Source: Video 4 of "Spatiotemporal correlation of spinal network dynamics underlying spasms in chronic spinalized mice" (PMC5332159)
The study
The authors cut the mouse spinal cord at the second sacral segment (S2), a model of spinal cord injury in which tail muscle spasms develop over weeks. They use electrophysiology, calcium imaging and optogenetics to ask what motor neurons and excitatory and inhibitory interneurons do in spasms.

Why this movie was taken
It images inhibitory interneurons as a population. The isolated sacral cord of VIAAT-Cre;R26-GCaMP3 mice, with the calcium sensor GCaMP3 in inhibitory neurons, is cut across and viewed end-on (10x objective, 20 frames/s) while a dorsal root is stimulated at low threshold. Colour shows fluorescence change (ΔF/F); the exact colour scale is not given. One half of the cord is shown, with a white drawn outline labelled Dorsal (top) and Ventral (bottom). Title cards introduce the recordings: the first is "control" (acutely transected); the caption says chronically transected cord is also shown. No clock is visible in the frames supplied; playback speed is unknown.

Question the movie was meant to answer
Where and when does calcium change in inhibitory neurons after dorsal root stimulation, and does this differ between acutely and chronically transected cords?

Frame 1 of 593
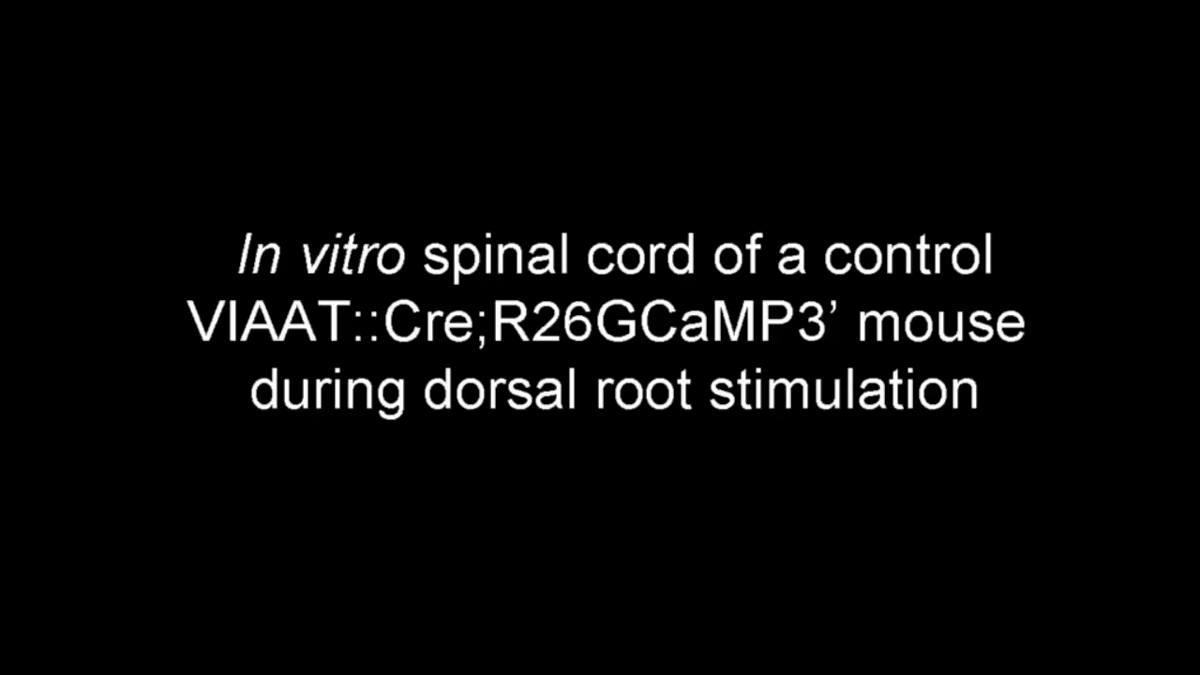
The system is the sacral spinal cord's local inhibitory network, kept alive outside the body and cut off from the brain. Its inhibitory interneurons load GABA and glycine into synaptic vesicles through VIAAT, so Cre driven from that gene confines GCaMP3 to them. When these cells fire, calcium enters through voltage-gated channels and the sensor brightens. The signal therefore reports spiking indirectly, lagging and outlasting it, and excitatory interneurons and motor neurons should stay unlabelled.

Sensory axons enter through the dorsal root. Low-threshold stimulation should mainly recruit large-diameter touch and muscle afferents, which are known to excite dorsal horn and deeper interneurons. Dorsal inhibitory cells filter sensory input, partly by presynaptic inhibition, while more ventral ones, including Renshaw and Ia inhibitory interneurons, restrain motor neurons.

The experiment asks where along this dorsal-to-ventral path inhibition is engaged and for how long. After chronic transection, motor neurons regain excitability without descending control, and spasms could reflect weak, mistimed or overwhelmed inhibition.

The card names the control, an acutely transected cord whose circuits have not had weeks to reorganise. No tissue is shown yet, so neither resting calcium nor a response can be judged.

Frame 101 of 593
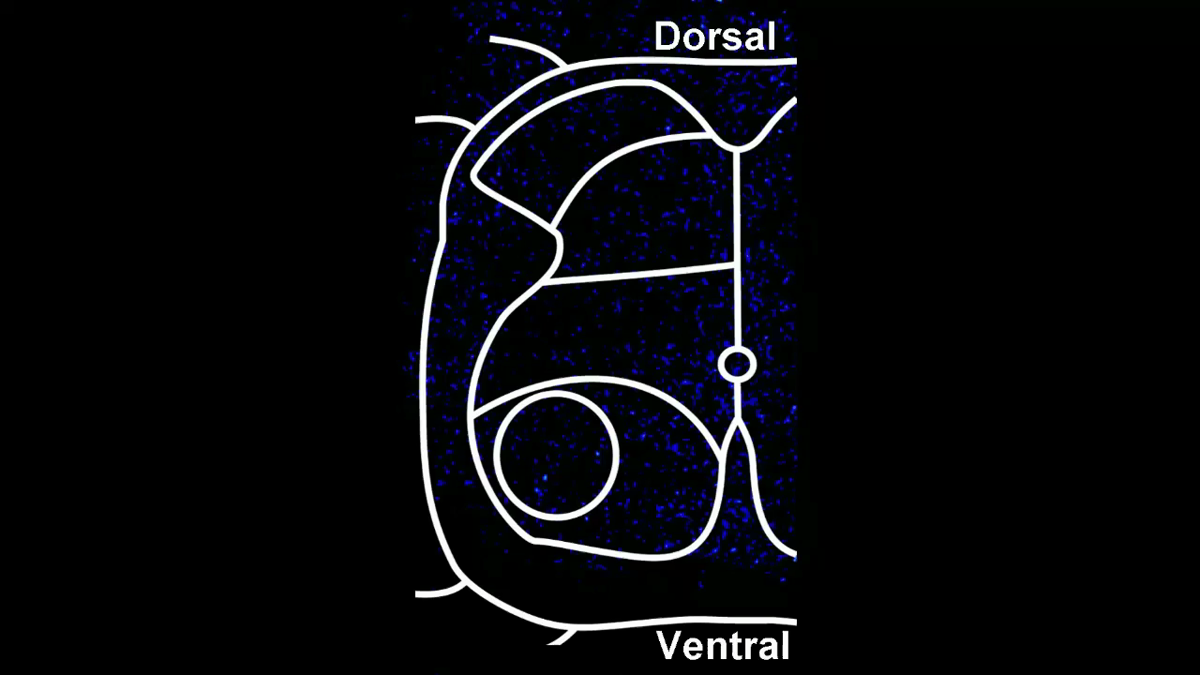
The inhibitory network of the acutely transected cord shows no coordinated activity here: no group of GCaMP3-expressing cells has raised its calcium together in the dorsal horn, intermediate zone or ventral horn. Weak, isolated specks scatter over grey matter, over white matter where few cell bodies lie, and even beyond the cord's edge, so most are probably noise in ΔF/F rather than spiking. A few brighter points lie within the ventral circle, which probably marks the motor neuron pool. They could be single active inhibitory cells, but one frame cannot separate these from noise.

The likeliest reading is a pre-stimulus baseline, though a response that had already decayed is possible, since nothing marks the stimulus. Low ΔF/F does not mean silence: steady firing is absorbed into the baseline, and sparse spikes may escape GCaMP3. If afferents recruit these cells, a clustered rise should stand out, probably dorsally first, where they enter.

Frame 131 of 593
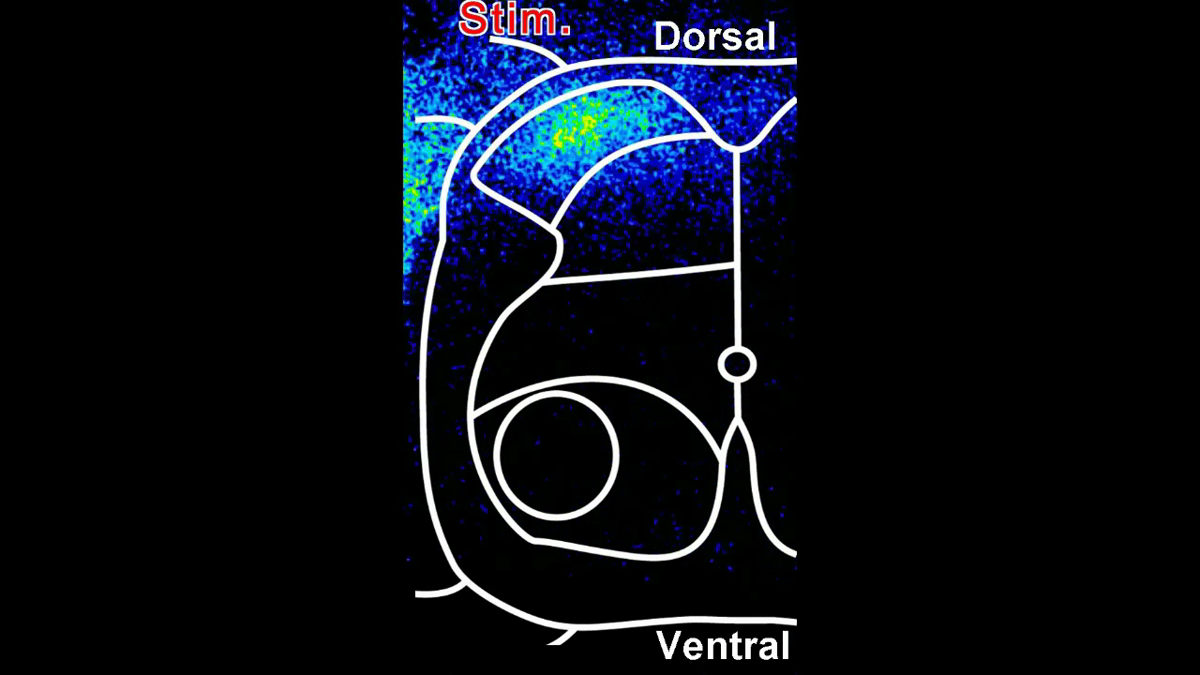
The dorsal root volley is now recruiting inhibitory neurons in the dorsal horn. The stimulus marker comes on after a quiet baseline, so frame 101 was pre-stimulus; its specks faded everywhere, which fits noise or baseline drift. Dorsal horn calcium is flat when the marker appears, first rises about four movie frames later, then climbs quickly to a strong focus in its outermost compartment, weakening into the deeper dorsal horn. Afferent terminals there probably release glutamate, making GABA and glycine neurons fire and admit calcium. The diffuse cloud suggests many cells plus their processes, blurred by scatter, so single neurons cannot be resolved.

The intermediate zone and ventral horn, including the motor pool circle, show no rise. Inhibition near motor neurons may follow later, or be too sparse to detect.

Signal outside the cord beside the root entry rises before the dorsal horn focus, and a weaker one appears at the same site in the excitatory-neuron control of this study (Video 3). It is therefore not peculiar to inhibitory cells; light from cord behind the cut face, root movement or unexpected sensor expression could produce it.

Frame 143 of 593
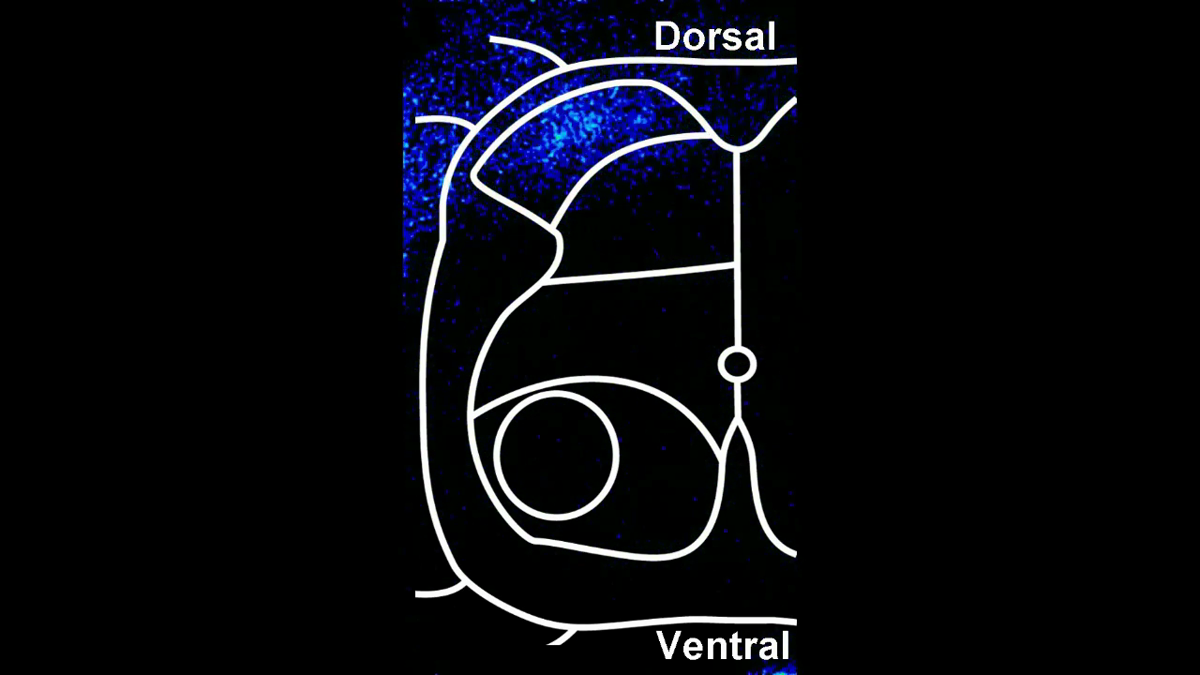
The dorsal horn inhibitory neurons complete a brief response and are now returning toward rest. Calcium keeps climbing and spreads through most of the outermost dorsal horn compartment, with a rise about a quarter as strong just beneath it, peaks about 15 movie frames after the marker came on, then falls to roughly a fifth of that peak. The decline starts while the stimulus marker is still on, so firing probably drops before the marker goes off, perhaps through transmitter depletion or mutual inhibition, unless the marker simply outlasts the volley. Pumps and exchangers then clear calcium and GCaMP3 releases it, so firing probably wanes earlier than the signal.

The intermediate zone and ventral horn stay quiet throughout, weakening the idea of a delayed inhibitory wave near motor neurons. This silence has limits: resting specks had already sunk to the bottom of the display before the stimulus, so a small ventral rise could be hidden. In this acute cord, detectable inhibition stays near the afferents' entry.

Signal outside the cord peaks slightly before the dorsal horn and falls alongside it, still clear here. Its earlier start makes scatter from this focus alone unlikely; its source remains unclear.

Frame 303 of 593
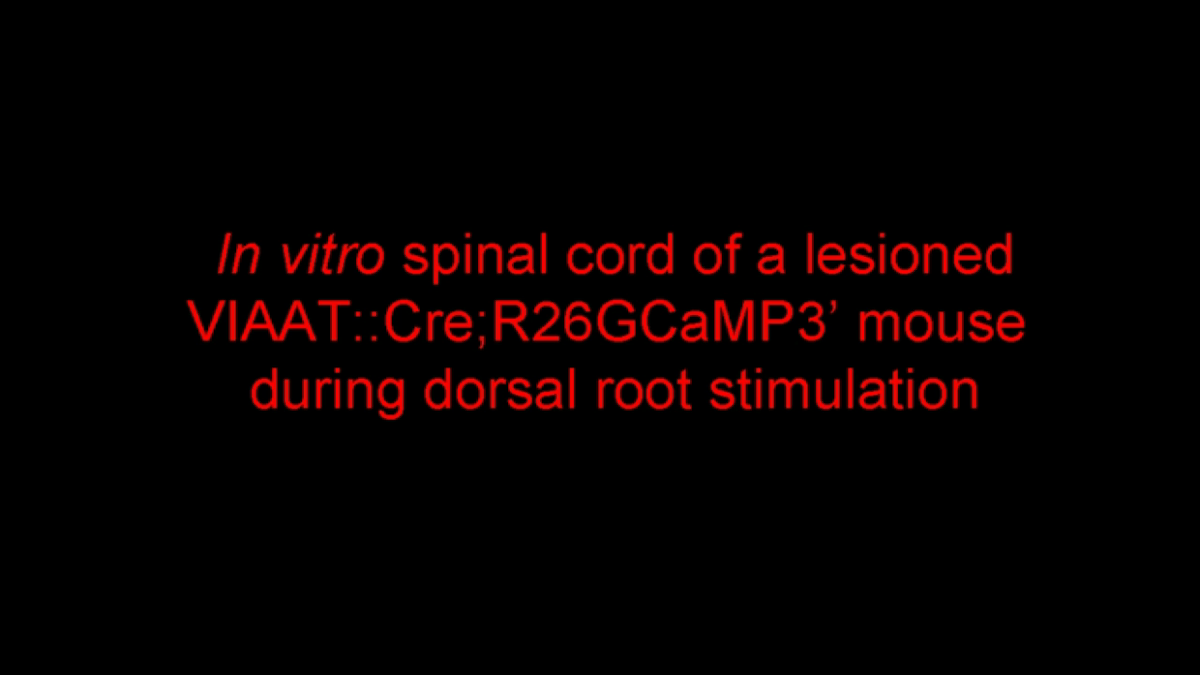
The acute cord's inhibitory neurons return to baseline, with no sign of a second wave of activity. The remaining dorsal horn calcium signal clears within about ten movie frames, and none reappears in the dorsal horn, intermediate zone or ventral horn in the rest of the control view. Signal beside the root entry is the last to go, a few frames after the dorsal horn. Calcium extrusion and buffering, with slow release from GCaMP3, probably account for the dorsal fade. The low-threshold volley therefore evokes no detectable self-sustaining population response here, though sparse firing could be missed.

The card now introduces the lesioned cord, presumably the chronically transected one. Its circuits have had weeks to reorganise, so the test is whether inhibitory cells respond more weakly, or more strongly, longer and further ventrally as excitation spreads. Stronger calcium would show greater recruitment, not necessarily more effective inhibition: loss of the chloride extruder KCC2 after cord injury is known to weaken GABA and glycine's hyperpolarising action (PMC9496934, PMC6927741).

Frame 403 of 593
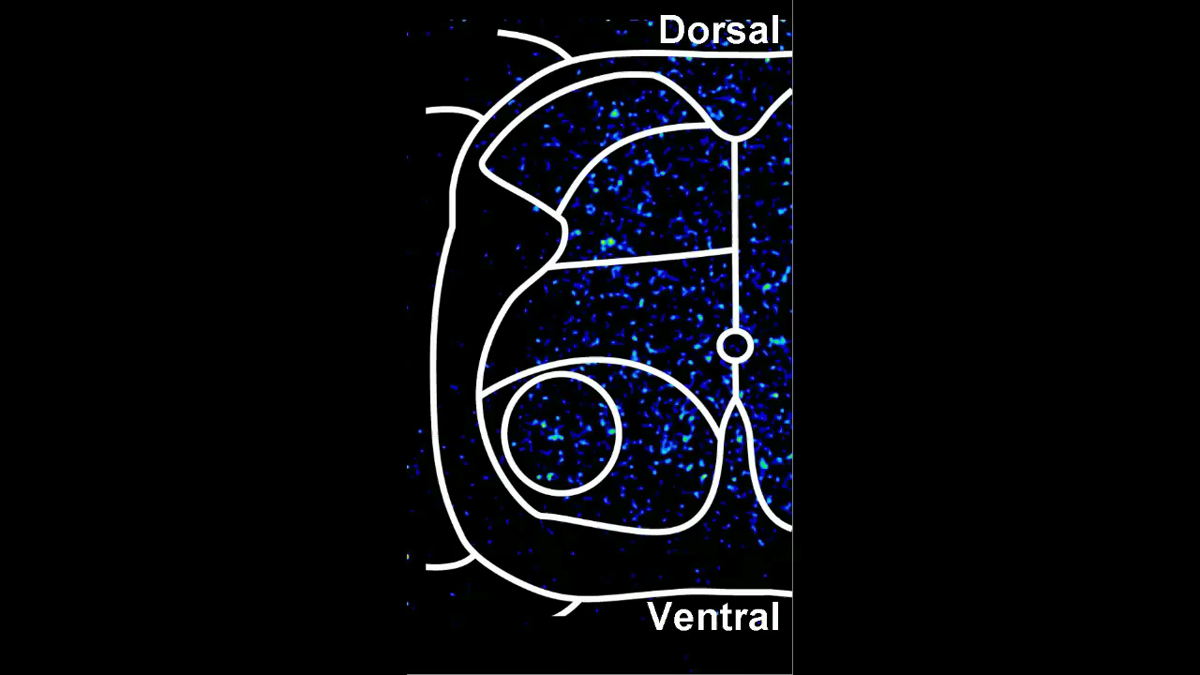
The inhibitory network of the lesioned cord shows no coordinated activity here: no patch of GCaMP3-expressing cells has raised its calcium together in the dorsal horn, intermediate zone or ventral horn. No stimulus marker is showing and the control began with a similar quiet baseline, so this is probably the pre-stimulus state, though one frame cannot show how steady it is.

Weak specks cover the grey matter and midline and are sparse in lateral white matter. That pattern could reflect where labelled cells and neuropil lie, but specks also reach the dorsal columns. Most are probably noise, and the few brighter points, some in the motor pool circle, cannot be called active neurons.

Chronic injury has therefore not left these cells in an obvious population burst at this moment. Steady firing could still be hidden, because ΔF/F subtracts the baseline, so resting inhibition cannot be compared between cords. The afferent volley must reveal any difference.

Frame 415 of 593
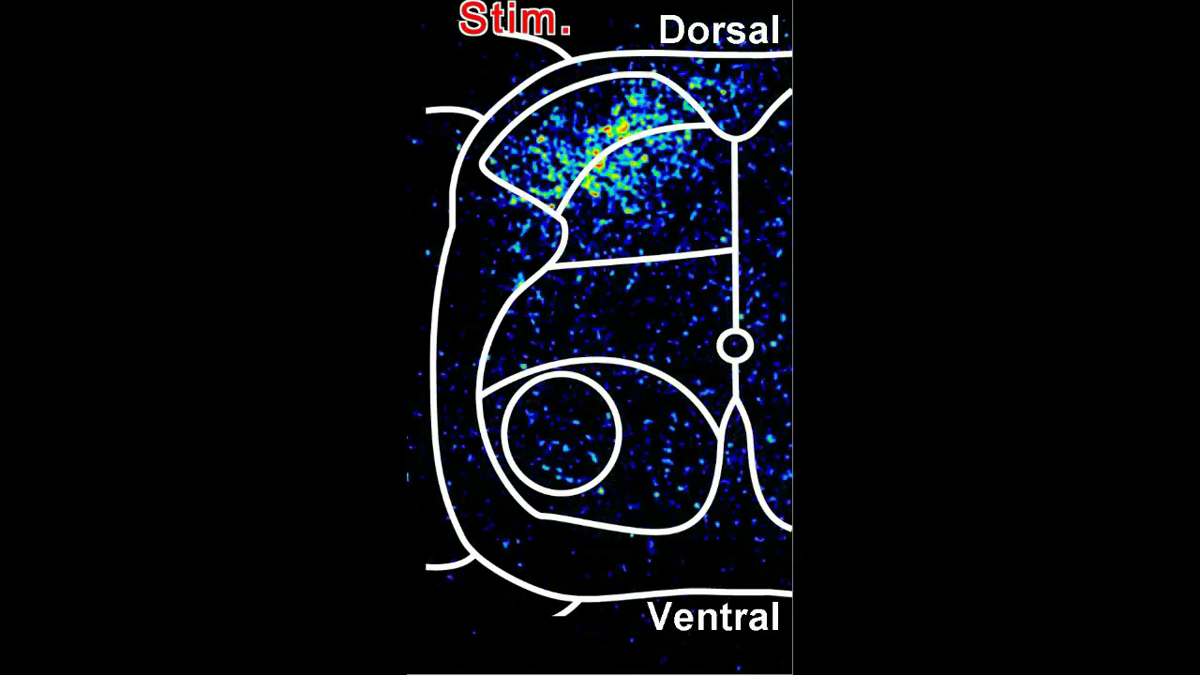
The dorsal root volley now recruits inhibitory neurons in the dorsal horn of the lesioned cord, so weeks of injury have not disconnected them from sensory input. Resting specks in grey matter thin before the marker appears, pointing to slow baseline drift or bleaching. Dorsal horn calcium then rises faintly about four movie frames after marker onset and jumps in the next, almost the same delay as in the control. That abruptness suggests many cells firing nearly together, probably through direct afferent excitation plus local excitatory relays.

The response straddles the border between the outermost compartment and the deeper dorsal horn, whereas the control's focus lay mainly in the outermost one. Deeper recruitment fits known large-afferent terminations and could reflect afferent sprouting or heightened excitatory drive after injury, but a different cut level or a schematic outline could also shift it. Brightness cannot be compared without a known scale and matched sensor expression.

A few points brighten along the lateral edge below, too few to call spread. The ventral horn and motor pool circle show no clustered rise, so inhibitory recruitment near motor neurons remains undetected so far.

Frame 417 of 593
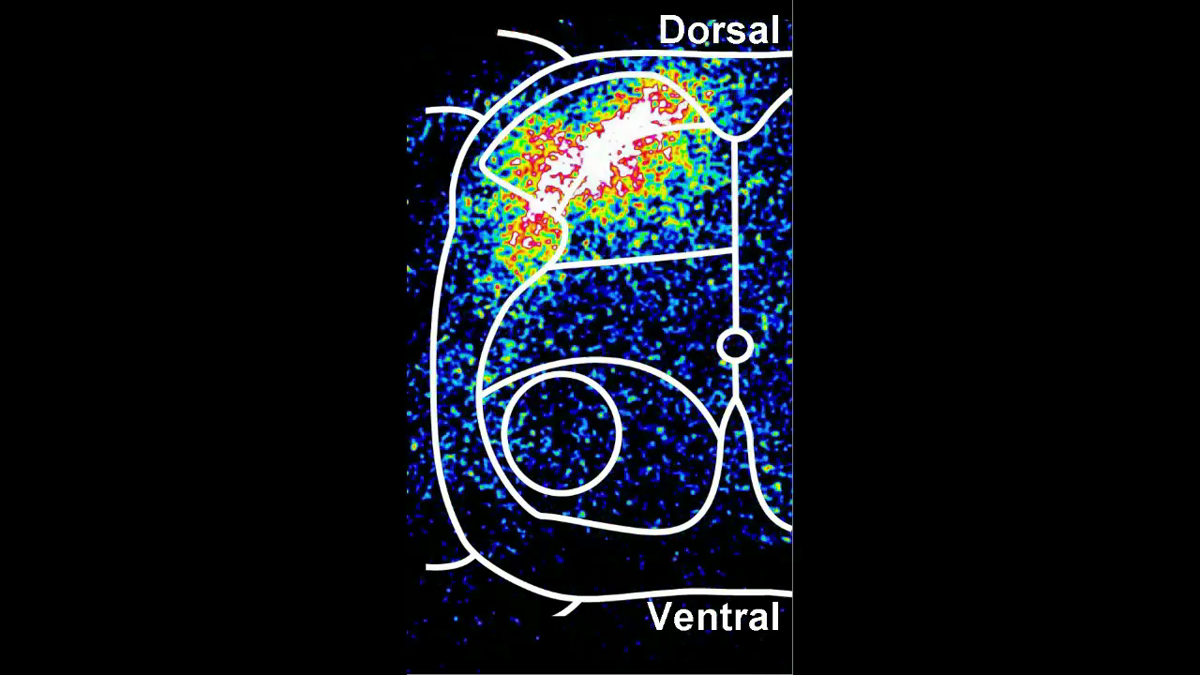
The lesioned cord's dorsal inhibitory neurons are firing in a much larger, near-synchronous burst. Most of the calcium rise comes in a single movie frame, then growth slows, as expected when many cells fire together and GCaMP3 integrates the calcium. The strongest signal forms a band along the border between the outer and deeper dorsal horn, reaching the top of the scale, so its true peak is hidden. Afferent input probably drives this quickly. In the study's excitatory-neuron recording from a lesioned cord (Video 3), the large dorsal rise comes about twenty movie frames or more after its marker, so at similar playback a mass excitatory burst is an unlikely trigger here, although a few fast excitatory relays could contribute.

Activity also extends past the lateral edge of the deep dorsal horn, so the earlier caution about spread there now gives way to a clear cluster. It may lie in lateral lamina V or nearby neurons if the outline fits imperfectly.

The marker is now off while calcium rises, but it lasted only eight movie frames, against nineteen in the control, which was also still rising at this delay. Marker offset is therefore no fair point of comparison. A faint rise across the intermediate zone, white matter and midline may be scattered light; the motor pool still shows no distinct cluster.

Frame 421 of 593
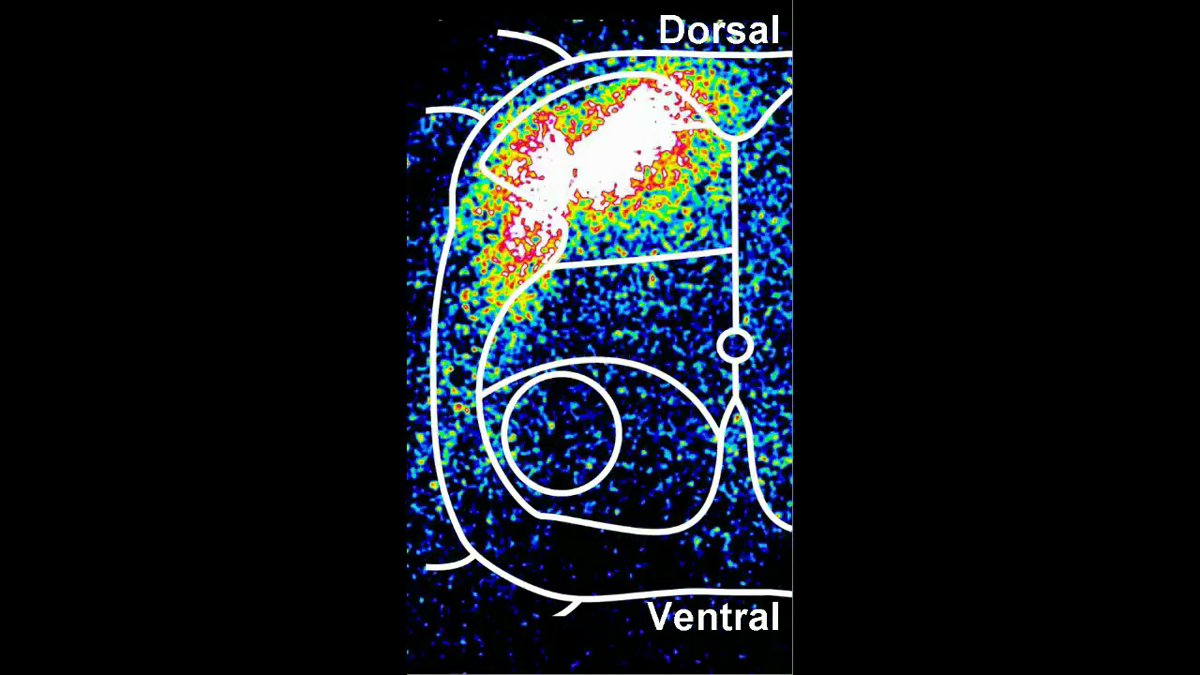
The lesioned cord's inhibitory neurons are still accumulating calcium after the stimulus marker has gone off. Measured from marker onset, the timing still matches the control, which was also climbing at this delay, so the difference so far is in strength and extent rather than duration. The saturated dorsal band thickens frame by frame into both the outer and deeper dorsal horn, and merges with the lateral cluster. Continued firing probably feeds this, although slow GCaMP3 kinetics contribute. In rats with chronic sacral transection, one dorsal root pulse is known to evoke excitation lasting about a second in motor neurons (PMC4026713), and similar prolonged synaptic drive could reach these cells. Some of the widening may be cells already active crossing the top of the scale, rather than new recruitment.

The lateral activity also creeps ventrally along the grey matter's edge, with scattered brightening in adjacent white matter. Scatter alone fits poorly, since the neighbouring intermediate zone rises only faintly; inhibitory axons in the lateral white matter or an ill-fitting outline could explain it. The motor pool still shows no cluster, so strong dorsal recruitment is not yet matched by detectable inhibitory activity around motor neurons.

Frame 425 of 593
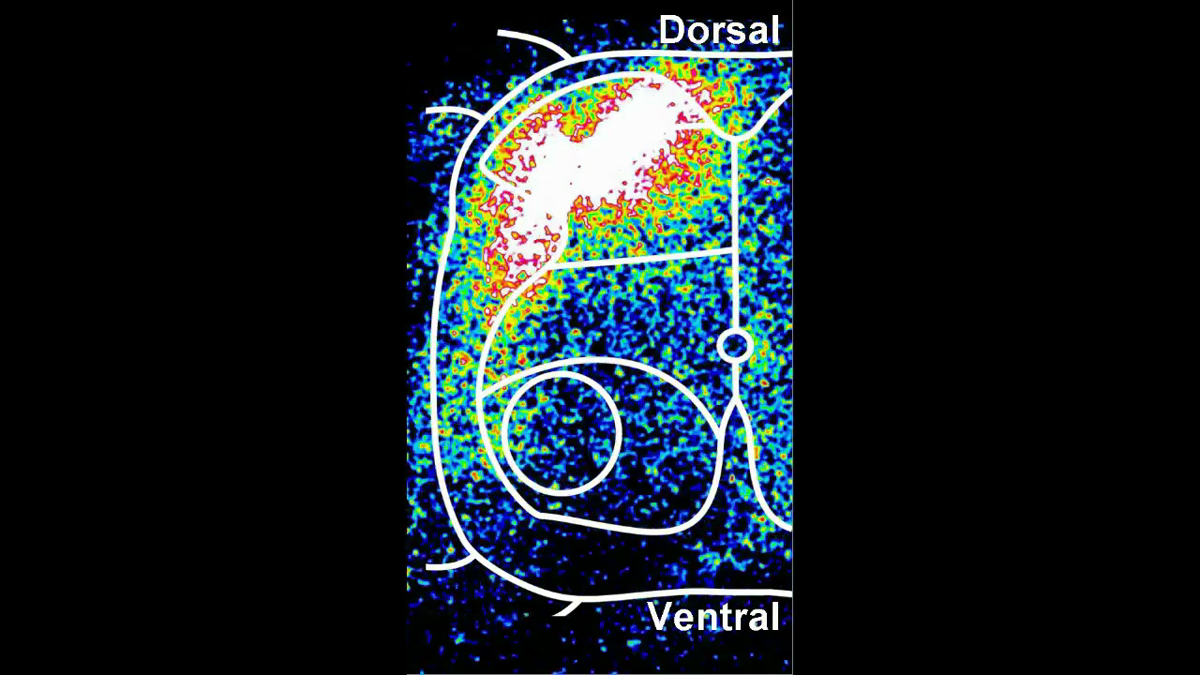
The lesioned cord's inhibitory response is still growing and now reaches beyond the dorsal horn, at about the delay from marker onset at which the control peaked. The saturated band thickens, and the lateral cluster intensifies and extends ventrally. Signal tracks first down the grey matter's lateral edge to the ventral horn border, then a weaker rise appears across the intermediate zone, lateral white matter, the midline and the motor pool's lateral rim. The opposite medial ventral horn joins in, rising more than the near-side ventral horn. This order could reflect local relays carrying drive to deeper inhibitory interneurons, some of them premotor or across the midline, with calcium also rising in inhibitory axons in white matter. The pool itself remains weak and without a distinct cluster, so inhibition of motor neurons cannot be inferred.

My earlier argument against scatter is weaker now that the intermediate zone is rising too: light from the dorsal focus could lift ΔF/F widely, especially in white matter if its resting fluorescence is low. The lateral tract, brighter than its surroundings, and the distant site across the midline remain the stronger evidence for real spread.

